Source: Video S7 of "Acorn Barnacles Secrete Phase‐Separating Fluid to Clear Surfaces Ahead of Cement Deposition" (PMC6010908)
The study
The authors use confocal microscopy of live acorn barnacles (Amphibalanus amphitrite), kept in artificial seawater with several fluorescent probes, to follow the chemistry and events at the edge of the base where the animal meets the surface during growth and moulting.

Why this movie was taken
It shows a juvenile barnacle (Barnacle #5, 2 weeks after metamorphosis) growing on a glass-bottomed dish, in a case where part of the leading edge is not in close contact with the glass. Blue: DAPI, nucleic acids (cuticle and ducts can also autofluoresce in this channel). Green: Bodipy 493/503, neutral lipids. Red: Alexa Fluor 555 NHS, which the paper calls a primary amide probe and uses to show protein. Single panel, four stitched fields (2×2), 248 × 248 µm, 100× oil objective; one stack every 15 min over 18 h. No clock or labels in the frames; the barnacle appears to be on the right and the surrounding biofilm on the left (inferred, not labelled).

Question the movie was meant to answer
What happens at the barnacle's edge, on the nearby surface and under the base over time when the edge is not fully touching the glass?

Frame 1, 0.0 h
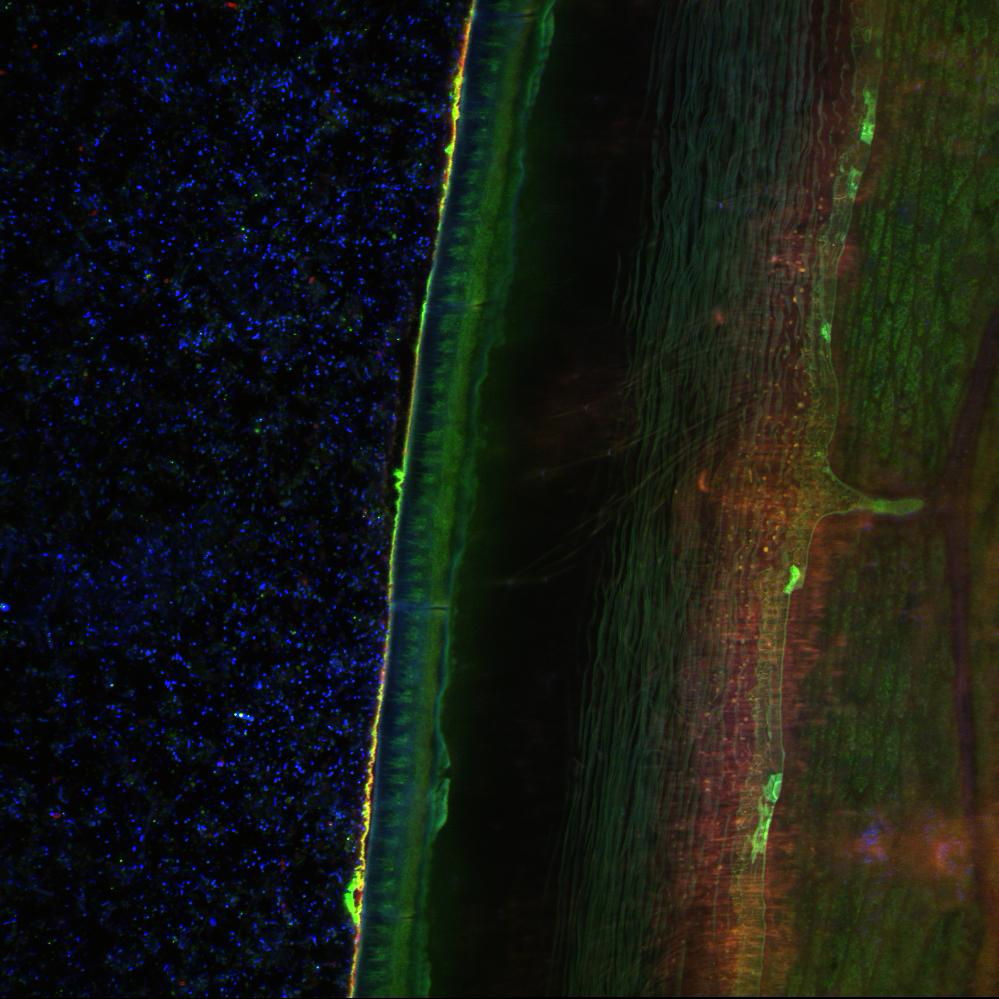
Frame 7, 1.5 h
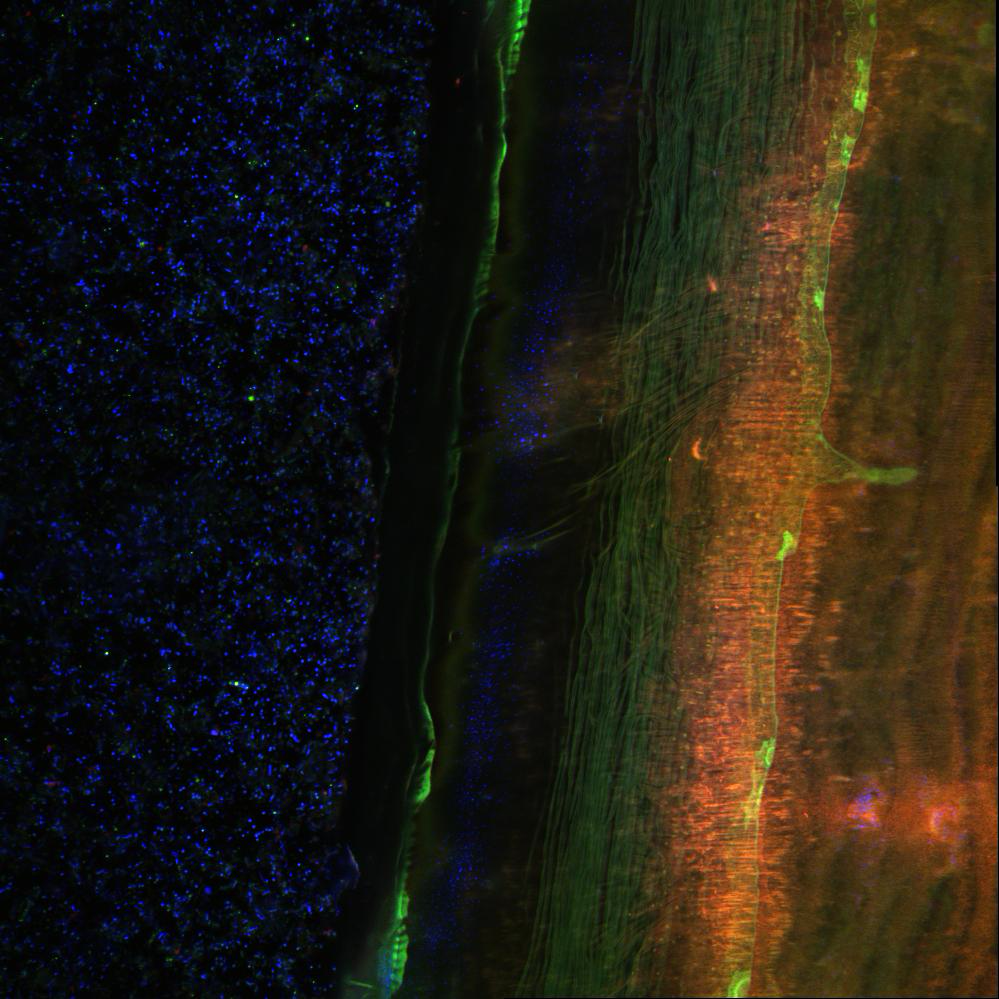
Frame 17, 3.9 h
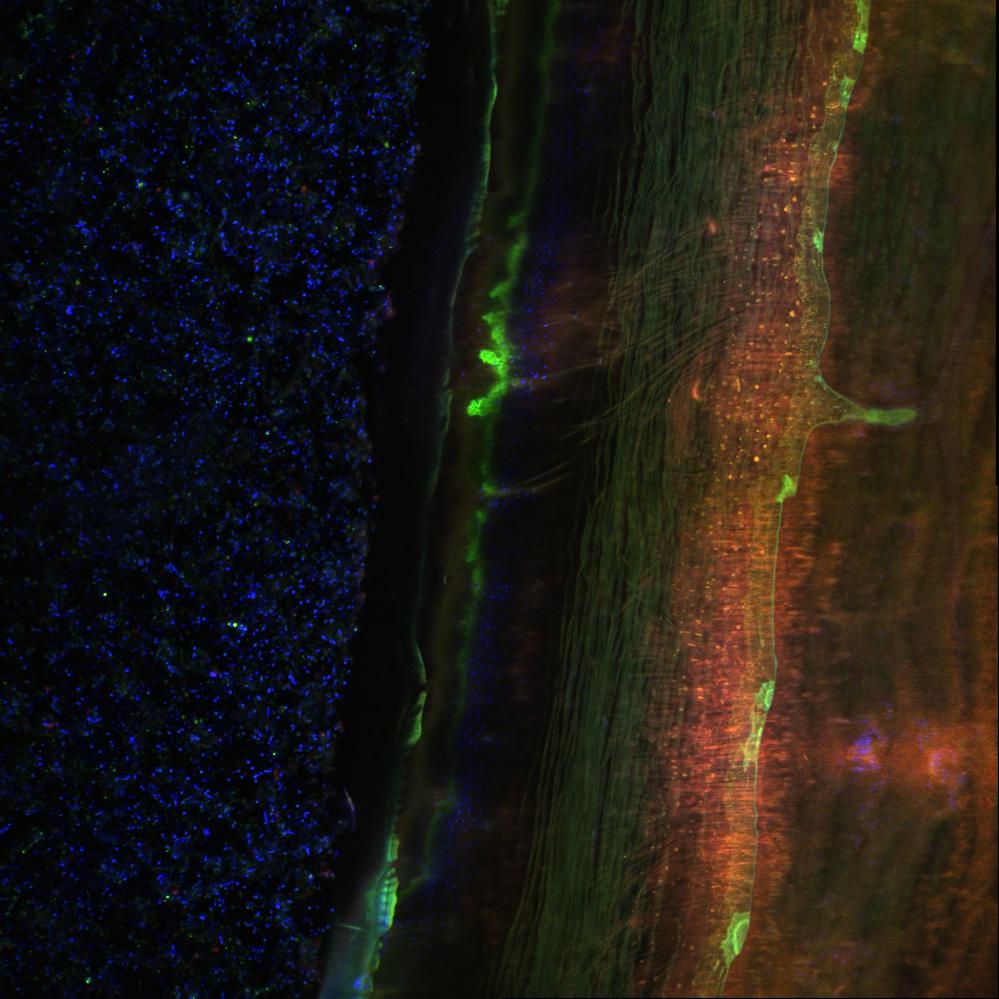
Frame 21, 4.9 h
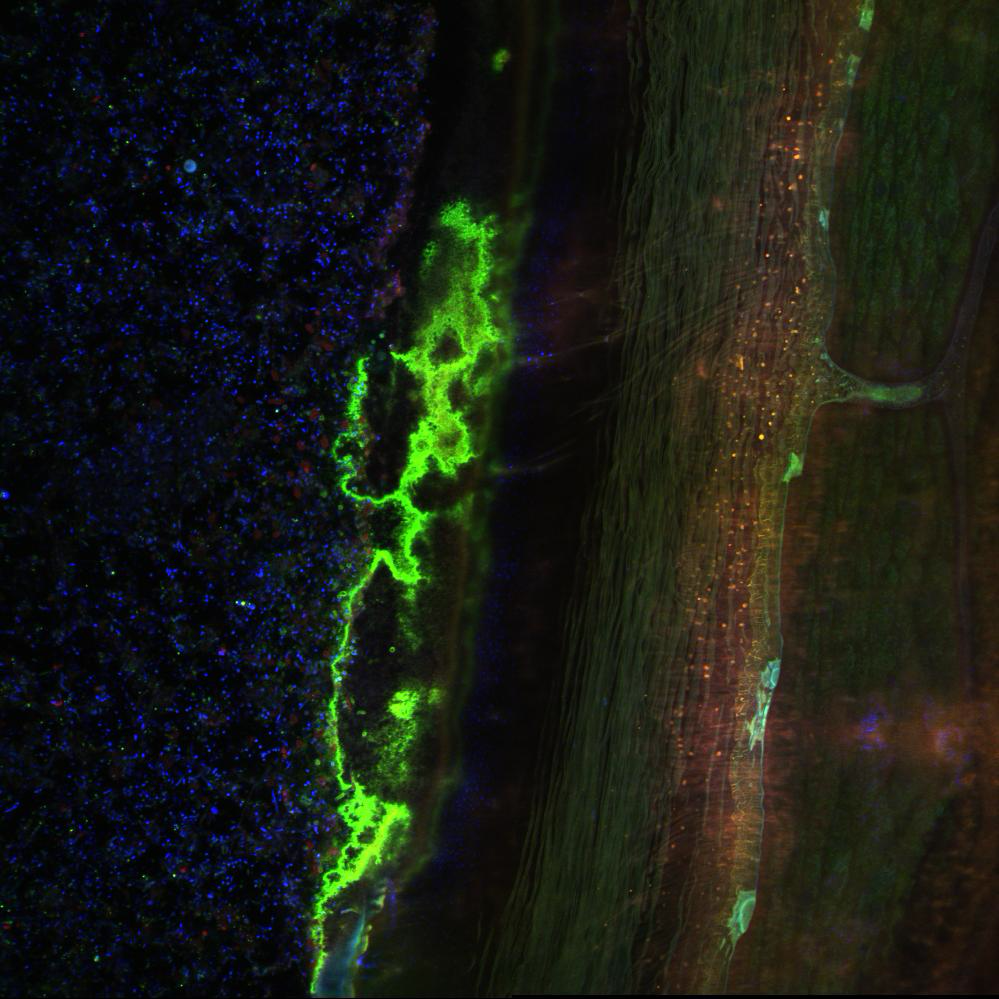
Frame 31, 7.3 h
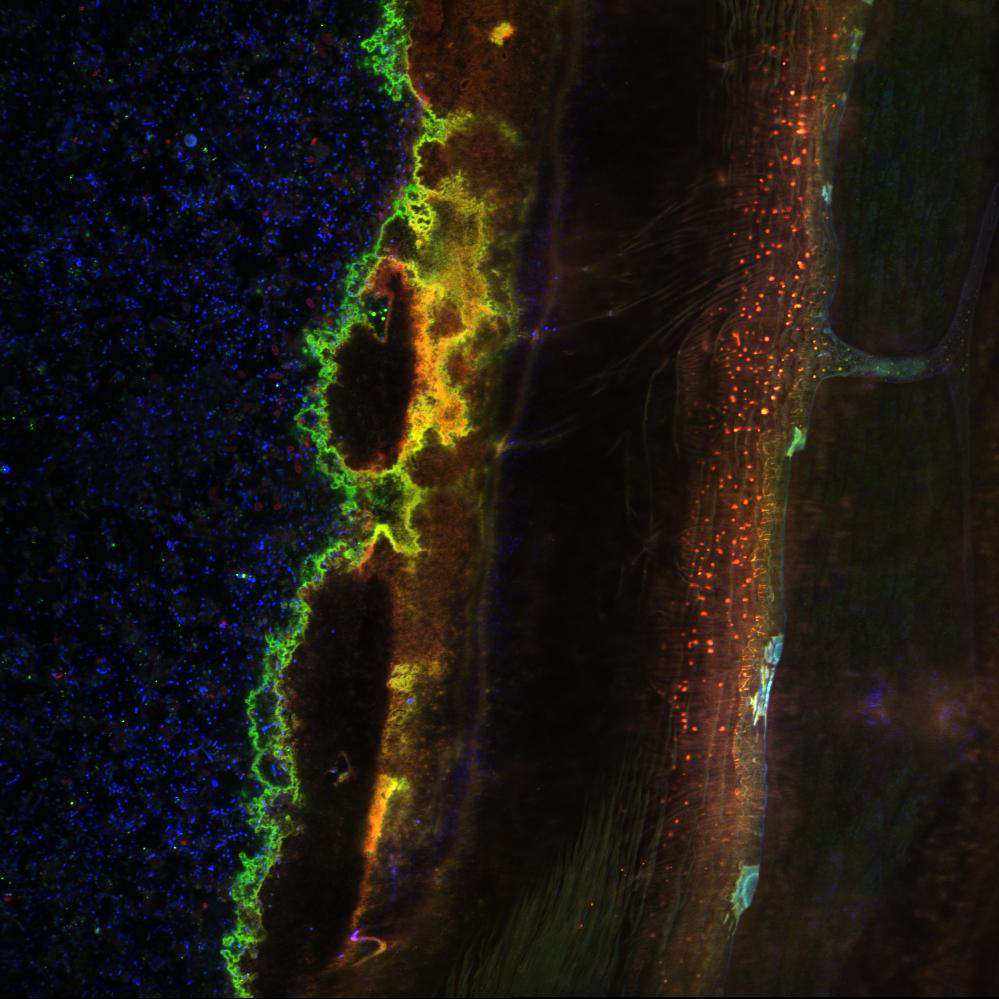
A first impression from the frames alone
The biofilm margin gains protein-type label before visible lipid arrives. Seen: from about 1.9 h, and clearly at 3.9-4.9 h, reddish NHS-positive speckle collects along the biofilm edge facing the barnacle. Lipid is still confined to the gap or has reached only other stretches of the edge. The biofilm further out does not show this. The notes start the effect on bacteria with lipid contact and later find no effect beyond the front. Inference: a diffusible, lipid-poor component may reach the bacteria first, depositing protein on them or making them permeable to the NHS dye. Alternatives are residue of the old rim coat, which slid to this edge by about 1 h, or dye concentrating at an exposed margin.

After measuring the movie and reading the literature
Biofilm bodies redden ahead of barnacle's lipid front
In one barnacle, 61 small bodies in the neighbouring biofilm took up a protein-reactive dye within about an hour of the surface-cleaning fluid appearing, while still more than 5 micrometres from visible fat, which suggests (but does not prove) that something invisible spreads out first.

Cause is untested here: the movie has no viability, oxidant or dye-free control, comes from one animal and samples every 15 minutes. What follows is timing and position.

The first reader saw reddish protein-type label gather at the biofilm margin from about 1.9 h, before lipid, with biofilm further out unaffected. The early part does not hold up. Red debris already lies beside the barnacle's rim at 1.0 h, and with the rim masked the margin shows no clear net gain up to 4.1 h.

The later part is real and wider than described. As lipid emerges into the gap at 4.4-5.1 h, red rises in the biofilm (6.4 to 10.3 at 20-35 um). Ninety-two small bodies, about 2 um wide, switch on; two quiet windows yield one each. Seventy-eight lie 2-45 um from the edge and 61 of these are more than 5 um from visible lipid. In all 61 red gains more than green, and 50 sites were already faintly red against 20% of random sites, so mostly resident bodies lit up. Lipid later reached 43 of the 61, median five frames on; 18 were not reached by f45.

The bodies follow release. Lipid appears low in the field first, then in the middle, then mostly higher, and so do the 61 bodies (r=-0.58, 0 of 5000 permutations). Density falls from about 20 to 1 per 1000 um2.

Several measurements count against a simple diffusion story. Onset does not scale with distance (rho 0.13). Seventeen of the 61 also gain some green, so dilute lipid is possible. Ten bodies lie beyond 45 um, with a small field-wide red step. How many are more than 20 um from lipid depends heavily on how lipid is defined. At the margin itself, green has begun to rise one frame before nominal arrival.

I favour a soluble, lipid-poor component acting ahead of the front, at about 55%. Membrane damage is one way to explain dye uptake; deposited protein and induced autofluorescence remain open, and dye uptake is no proof of death in biofilms.

The paper already reports oxidised biofilm, with carbonyl staining within 10 um of lipid. It does not report these NHS-positive bodies or their timing; Fig 4f skips the event and Fig 2 does not evidently show it. None of five other movies can test it. It is a modest extension of a known effect.

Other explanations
1. Displaced rim coat or compacted debris. For: explains the early red margin, net gain about zero. Against: cannot explain bodies lighting up 10-45 um away. About 85% for the early speckle, <5% for the late event.
2. Dye-labelled barnacle protein diffuses out and sticks to bodies. For: broad red rise accompanies them. Against: red in the gap rises only with lipid at f19-20. About 25%; would itself be a diffusible agent.
3. Dye or seawater exchange, focus or gain change. For: small red step at 60-85 um at f20-21, 10 of 92 bodies beyond 45 um, brightness fluctuation and loss of a cuticle fold around f18. Against: laser power and gain held constant; far-field blue texture steady (sd 21.8-22.9, f18-21); gradient and along-edge order. About 12%.
4. Dilute or out-of-plane lipid. For: green rises slightly; 17 of 61 gain >5 in green. Against: red gain exceeds green in 61 of 61; in Fig 4e-f the front's foot leads at the glass, though these sections are sparse. About 12%.
5. Induced red autofluorescence (oxidised phenolics). Untested without a dye-free control; about 10%.
6. Cells migrating in. Against: bodies stay in place; 50 of 61 sites already occupied. <5%.

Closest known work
Nearest opened: PMC6010908 (source). Same: chemical action on biofilm beyond the lipid (carbonyls within 10 um), ROS in the lipid phase. Left as new: discrete NHS labelling of 61 bodies >5 um from visible lipid in one animal, its timing before contact and its order along the edge.
PMC6482146 (passages opened): propidium iodide marks 76-96% of adherent bacteria 'dead' while most are active, because of extracellular nucleic acid; so dye uptake here must not be read as death. No barnacle.
Search results only, not opened: PMC3167804 (trypan blue enters viable cells through toxin pores), PMC4519255 (peroxidase in A. amphitrite shell), PMC8639568 (lysyl-oxidase-like protein in cyprid cement gland), PMC9254672 (barnacle larvae and fire coral): context, none on biofilm labelling.
Seven searches found no report of this event; openly licensed literature only.

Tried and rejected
Early gain as evidence of diffusion: no clear net gain with the rim masked. Radial front: onset vs distance not significant, so no diffusion constant. A claim about bodies >20 um from lipid: dropped as a headline because the count runs from 1 to 37 of 78 with the lipid definition. A half-hour lag before contact: replaced; it mixed in bodies already at the lipid, and the 43 that were clear of it have a median of 5 frames. Repeats in S1-S5: not testable. Lipid arrival was not found in five of 35 edge bins (410-490), which were left out of the alignment.

